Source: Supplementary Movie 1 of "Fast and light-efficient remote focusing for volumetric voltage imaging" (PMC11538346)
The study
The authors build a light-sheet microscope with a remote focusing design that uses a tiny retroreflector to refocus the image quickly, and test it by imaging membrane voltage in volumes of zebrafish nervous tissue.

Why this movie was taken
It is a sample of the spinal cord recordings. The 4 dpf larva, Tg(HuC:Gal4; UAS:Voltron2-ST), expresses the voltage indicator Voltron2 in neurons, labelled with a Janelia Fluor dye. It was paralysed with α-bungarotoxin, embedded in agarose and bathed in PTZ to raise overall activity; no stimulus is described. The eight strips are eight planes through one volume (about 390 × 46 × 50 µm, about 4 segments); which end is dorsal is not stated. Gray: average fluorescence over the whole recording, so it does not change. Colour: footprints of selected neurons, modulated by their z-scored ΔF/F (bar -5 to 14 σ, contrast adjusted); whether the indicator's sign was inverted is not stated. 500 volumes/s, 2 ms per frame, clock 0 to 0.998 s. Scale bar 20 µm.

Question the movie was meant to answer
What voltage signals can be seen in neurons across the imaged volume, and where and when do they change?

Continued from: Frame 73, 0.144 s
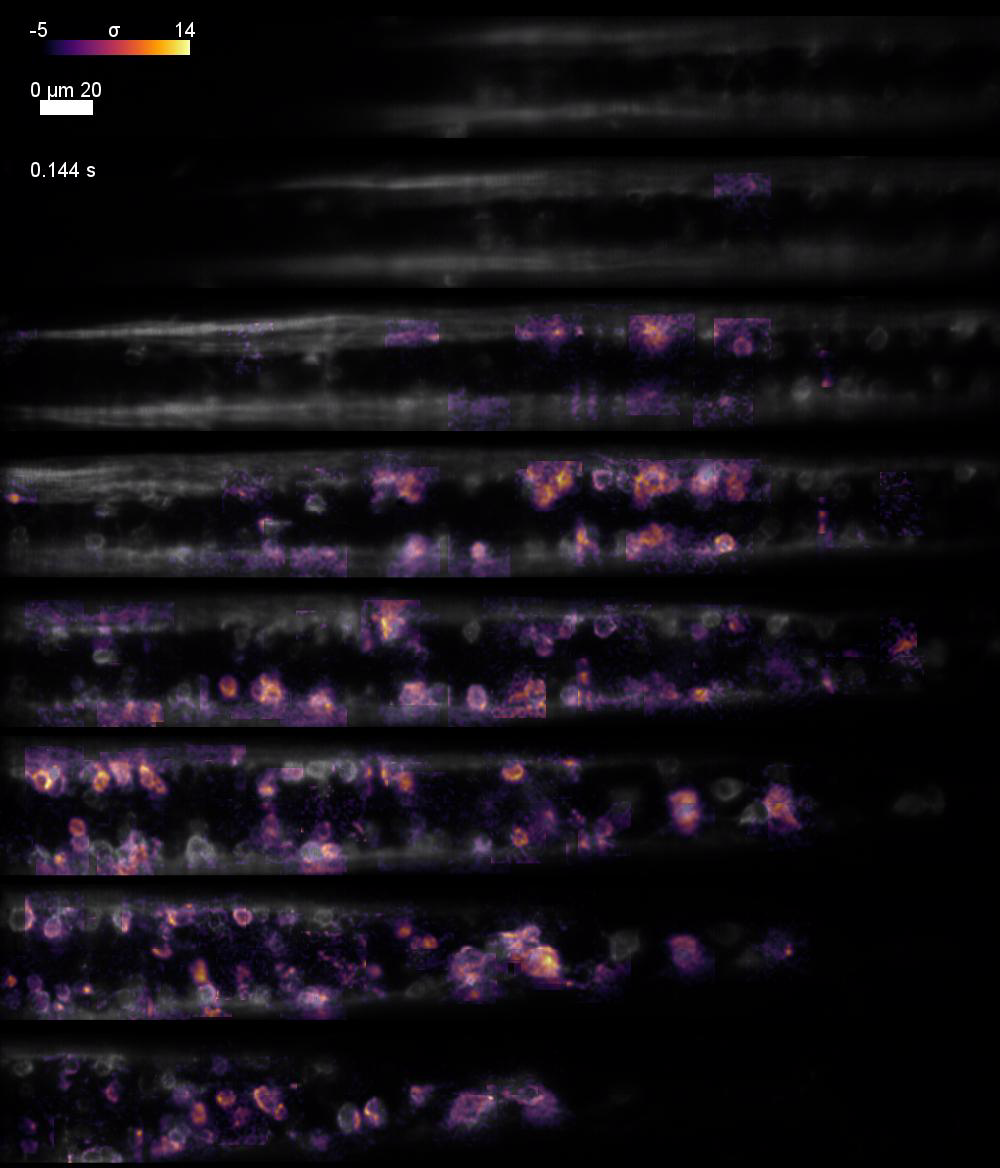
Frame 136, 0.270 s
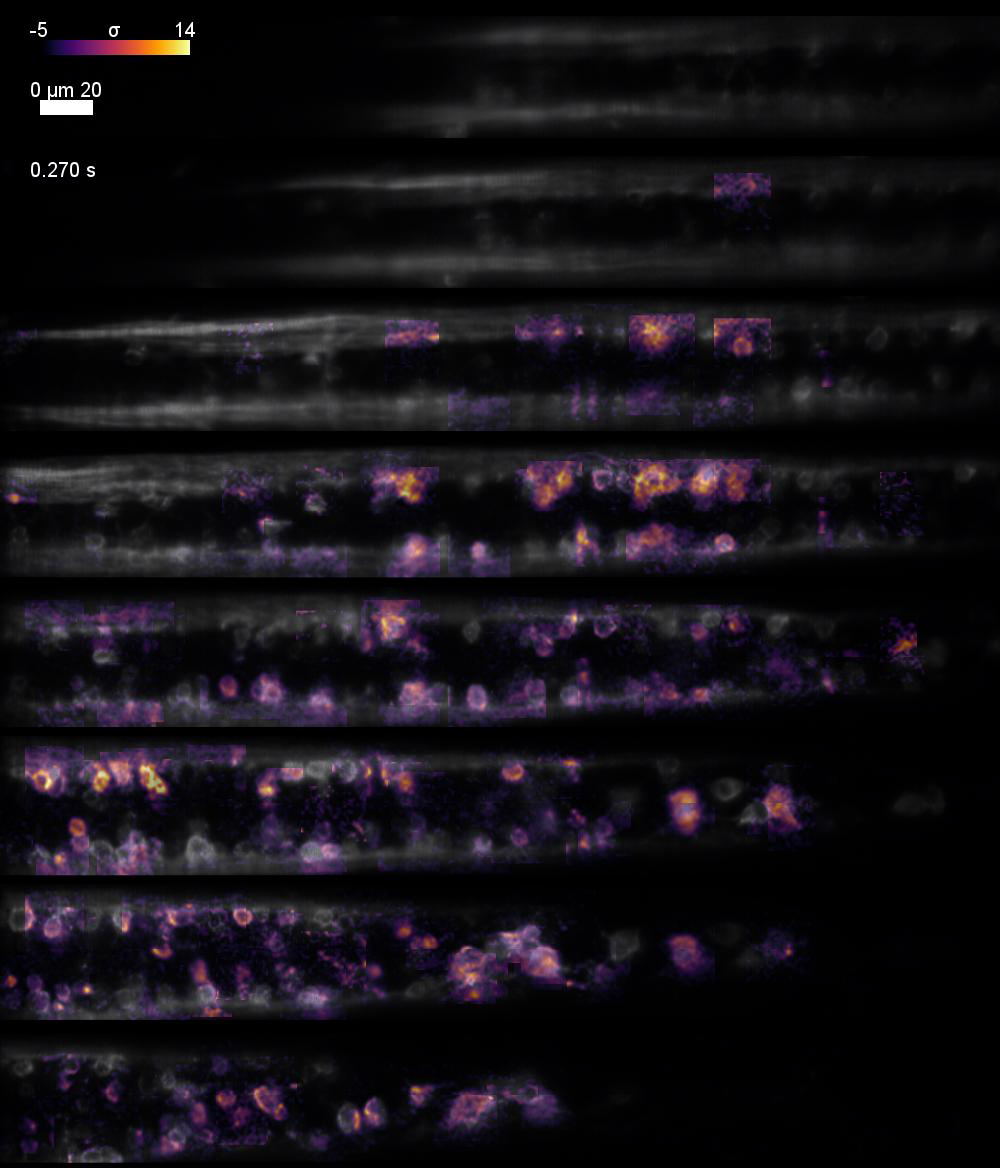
The cord is still alternating, but its rhythm has slowed by half. The second side peaks at about 0.148 s, the first at 0.168 s, the second at 0.192 s, the first at 0.232 s and the second again now. The cycle therefore lengthens from about 32-36 ms to 64-78 ms, roughly 15 Hz, and the swings become smaller. Larval swim episodes often slow as they proceed, probably because excitatory drive falls.

The slowing changes which cells take part. Many first-side fourth-, fifth- and sixth-plane cells that led the fast cycles hardly rise at 0.232 s, while a fifth-plane pair is stronger than in most fast cycles. A first-side sixth-plane cell that was nearly silent through the fast cycles after the first produces a run of brief peaks at 0.220-0.230 s, riding on a depolarisation, probably a burst of spikes. This resembles other larval work, where bursting descending V2a neurons fire mostly late in an episode at slower frequencies (PMC11407768), though these cells are unidentified.

The large midline cell that spiked stays slightly raised until about 0.2 s and has settled by 0.23 s. A small seventh-plane cell near the large midline cells rises and falls over about 40 ms around 0.2 s, a wave outside the shared rhythm.

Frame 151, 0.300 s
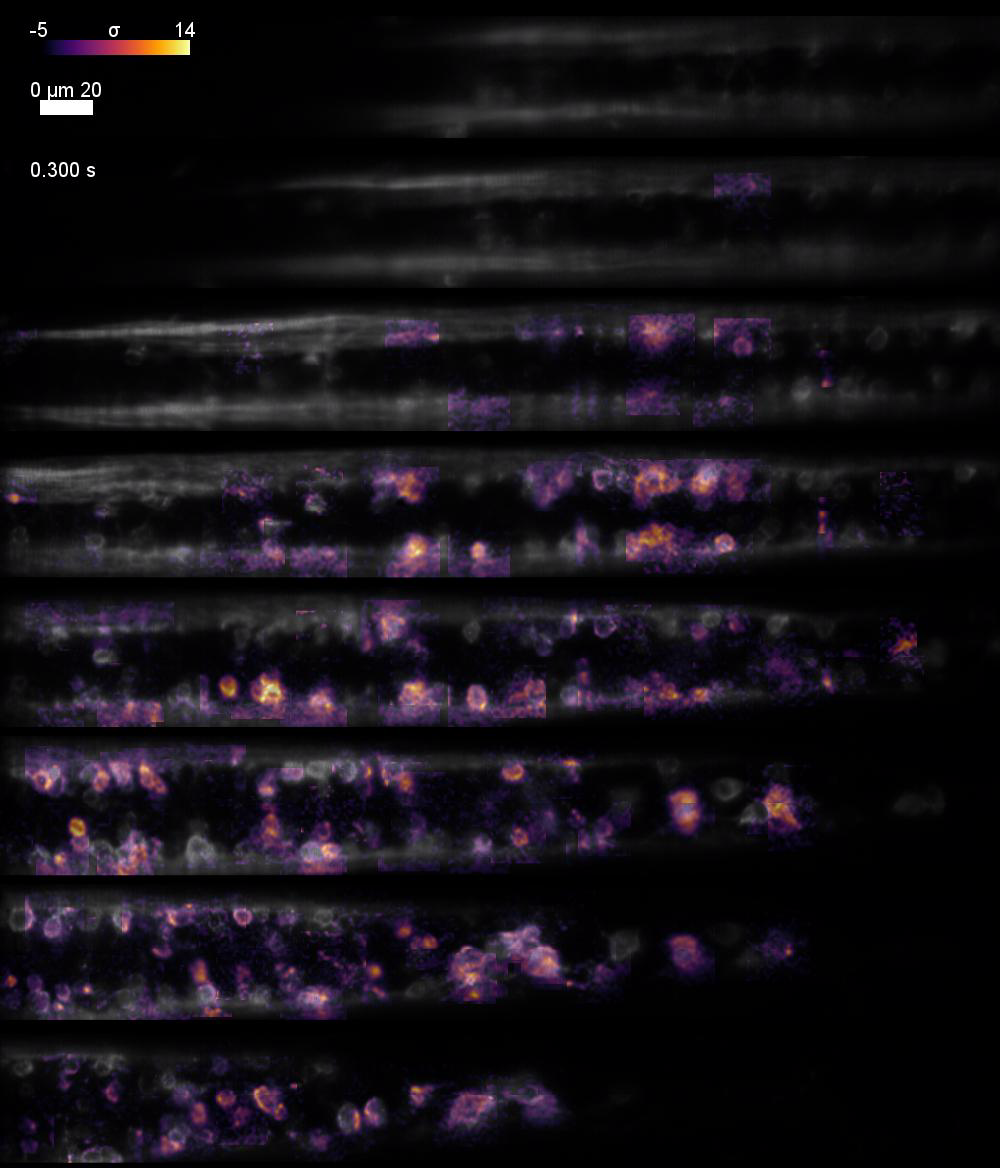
The cord has handed the drive from the second side to the first at the slowed pace. Second-side fourth- and sixth-plane cells repolarise gradually from about 0.276 s. First-side fifth-plane cells begin to depolarise at about 0.280-0.284 s and the side is near its peak now, about 70 ms after its last peak at 0.232 s and some 30 ms after the second side's. That is twice the early cycle, so the slowing has lasted at least two cycles.

The burst is again led by the cells that suit the slow rhythm. The first-side sixth-plane cell gives its brief peaks at about 0.290-0.296 s, and the fifth-plane pair is strong by now, while several cells that dominated the fast cycles rise only weakly. Fast-cycle interneurons have probably dropped out as excitation fell, though this movie does not identify them.

One first-side fourth-plane cell is bright with the opposite side at about 0.274 s and fades as its neighbours depolarise, so its input is differently timed. The large midline cells stay steady, with no new spike evident.

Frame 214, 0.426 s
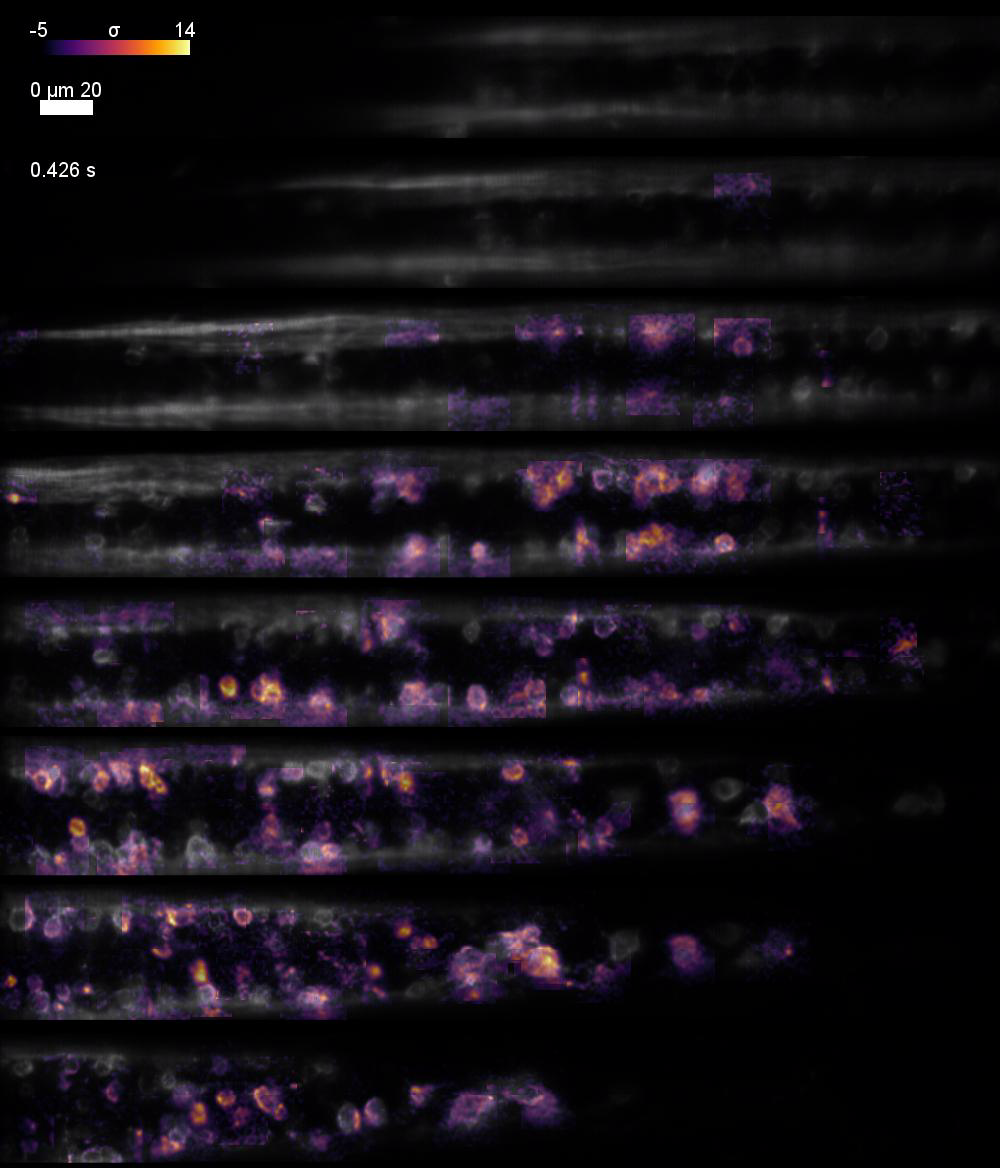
The swim drive has become weaker but keeps alternating on a slow cycle. The second side peaks at about 0.33 s, the first weakly at about 0.366 s, the second weakly at about 0.402 s, and the first is rising again now. Each cycle lasts about 65-75 ms, so no extra fast cycles are hidden between these peaks. Fewer first-side cells join than at 0.300 s: the fifth-plane pair and one sixth-plane cell respond most clearly, while many fourth-plane cells stay weak. Excitation has probably fallen close to what only the most readily recruited cells can follow.

The most abrupt events are in the large midline cells. One lying further along the cord, seen in the sixth and seventh planes, jumps between 0.370 and 0.372 s and fades within about 6 ms, probably a single spike. Then the seventh-plane cell that fired at 0.132 s fires again at 0.412 s, with the same one-volume rise, and is still slightly raised now.

The first spike follows a weak first-side peak and the second falls at a handover, with neither side dominant. These spikes therefore show no fixed phase in the swim cycle, which favours spontaneous or sensory activity over swim-locked drive.

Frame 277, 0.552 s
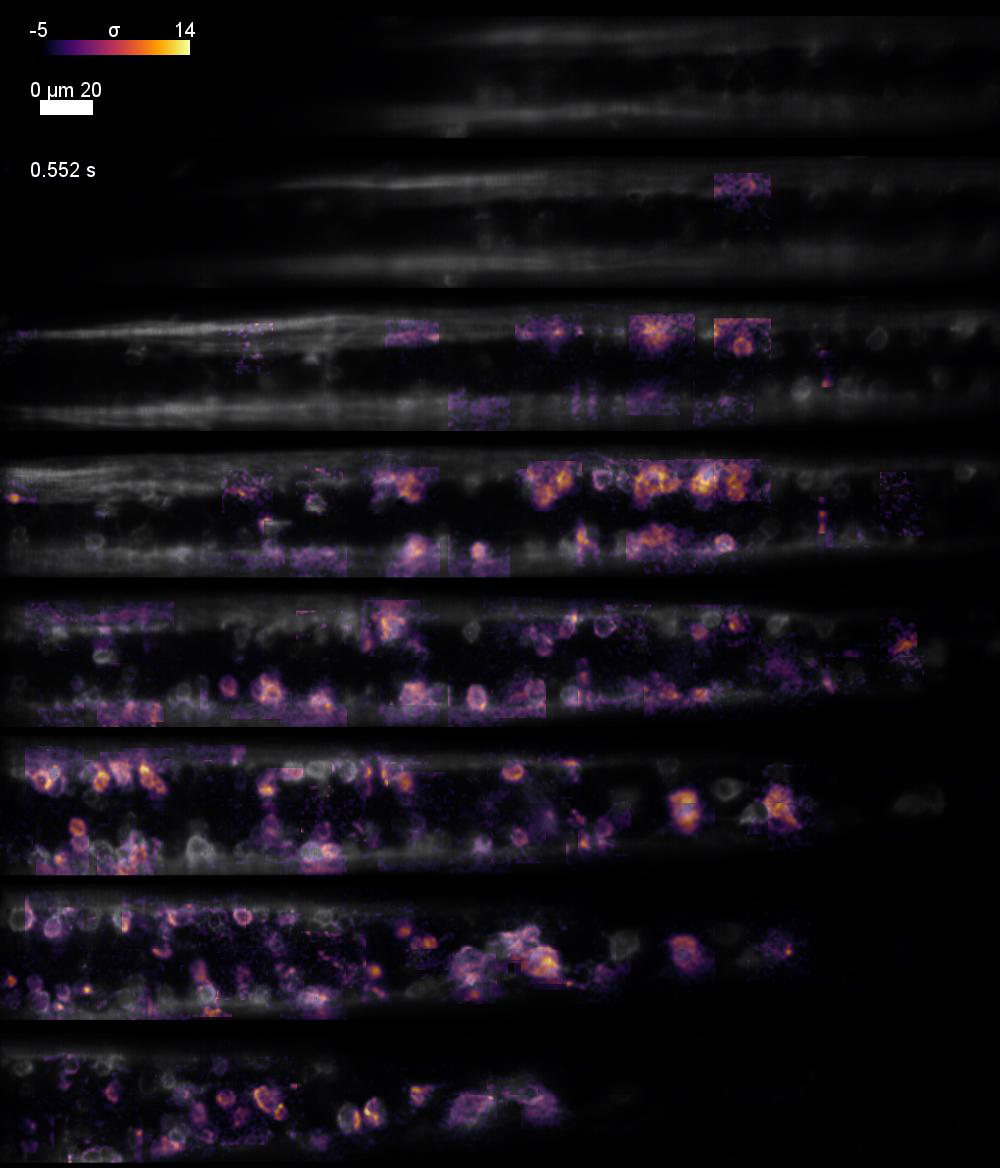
The slow swim rhythm goes on at low amplitude. The first side peaks at about 0.440 s, the second at about 0.472 s, the first at about 0.510 s, and the second is weakly depolarised now. The cycle is still about 70 ms, and one side falls while the other rises, so crossed inhibition probably still separates them. The first-side fifth-plane pair and sixth-plane cell again carry much of the first side's signal, and the sixth-plane cell's brief peaks at about 0.424-0.430 and 0.490-0.500 s come roughly 10 ms before the side as a whole peaks. That cell may help start each slow burst, or may simply have a lower threshold.

A different large midline cell, in the seventh and eighth planes beside the one that fired at 0.412 s, jumps between 0.500 and 0.502 s and decays over about 8 ms, probably a single spike. It falls on the first side's rise, as the spike at 0.132 s fell near a first-side peak, but the one at 0.412 s did not, so shared drive remains uncertain. Neighbouring large cells do not fire with it, so they share no common trigger here.

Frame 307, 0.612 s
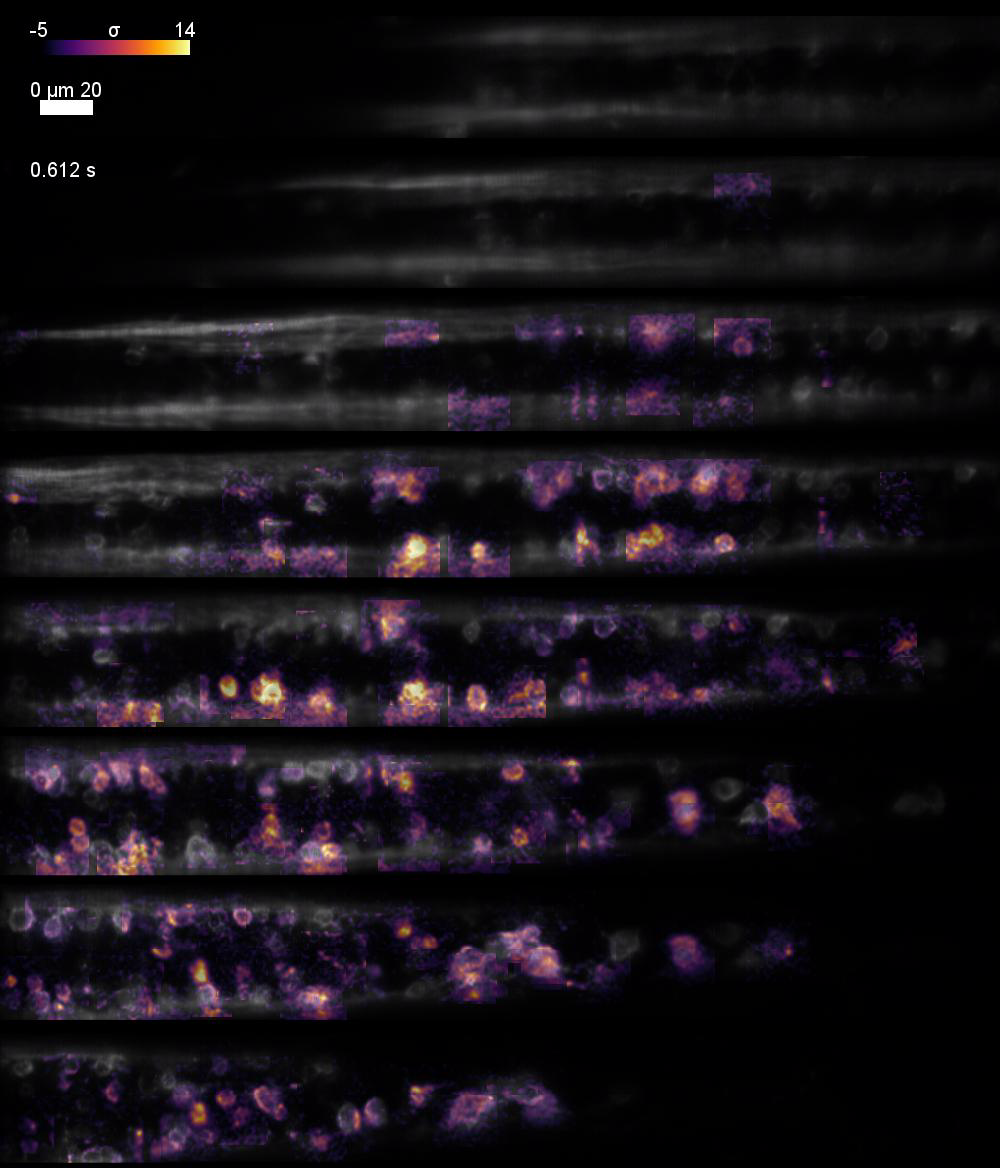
The cord has passed through a lull and then restarted with a strong first-side burst. The second side holds a weak, drawn-out depolarisation from about 0.545 to 0.58 s, and neither side bursts broadly until about 0.602 s. First-side bursts are thus about 100 ms apart instead of 70 ms, either one very long cycle or a brief gap between episodes.

Drive on the first side builds in steps. The sixth-plane cell that leads the slow cycles starts its brief peaks at about 0.582 s. A fourth-plane cell and some fifth-plane cells depolarise gradually from about 0.592 s, then much of that side joins by 0.612 s, from the fourth to the seventh plane, including cells that had been nearly silent in the slow rhythm. Early cells may be more excitable, with recurrent excitation then probably recruiting the rest. Several second-side cells dim as this happens, as crossed inhibition predicts.

The small seventh-plane cell beside the large midline cells dims steeply from about 0.59 s, below its usual level, as the first side builds. This could be inhibition arriving with the burst, but its slow waves make chance overlap possible. The large midline cells show no spike.

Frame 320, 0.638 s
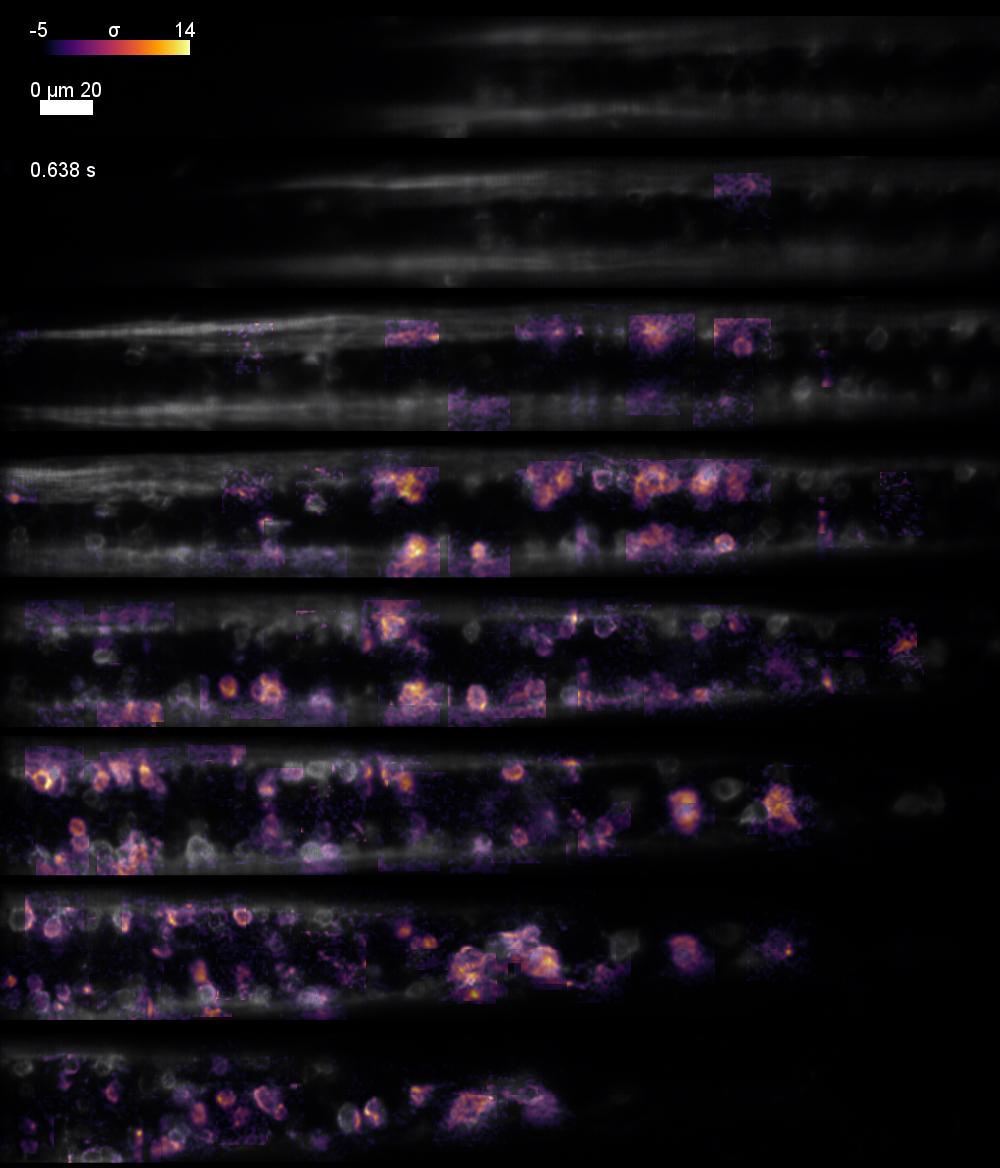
The restarted swim burst has ended on the first side and drive is passing slowly to the second side, so the restart produced an alternating response. Repolarisation is staggered: some first-side sixth-plane cells and one fifth-plane cell fade by about 0.616 s, a fourth-plane group further along the cord holds until about 0.620 s and is weak by 0.630 s, while one fourth-plane cell and one fifth-plane cell remain depolarised now. Those two may receive longer drive or repolarise more slowly, as in earlier cycles.

Second-side fourth-plane cells strengthen moderately from about 0.624-0.634 s, and some sixth-plane cells at one end of the imaged cord are strongest now. The rise begins as the first side fades, as expected if crossed inhibition wanes. It is still partial 26 ms after the strong first-side phase, longer than the early half-cycles of about 14-16 ms, which favours a slower rhythm.

Some large seventh-plane midline cells brighten slightly and gradually, without a clear spike.

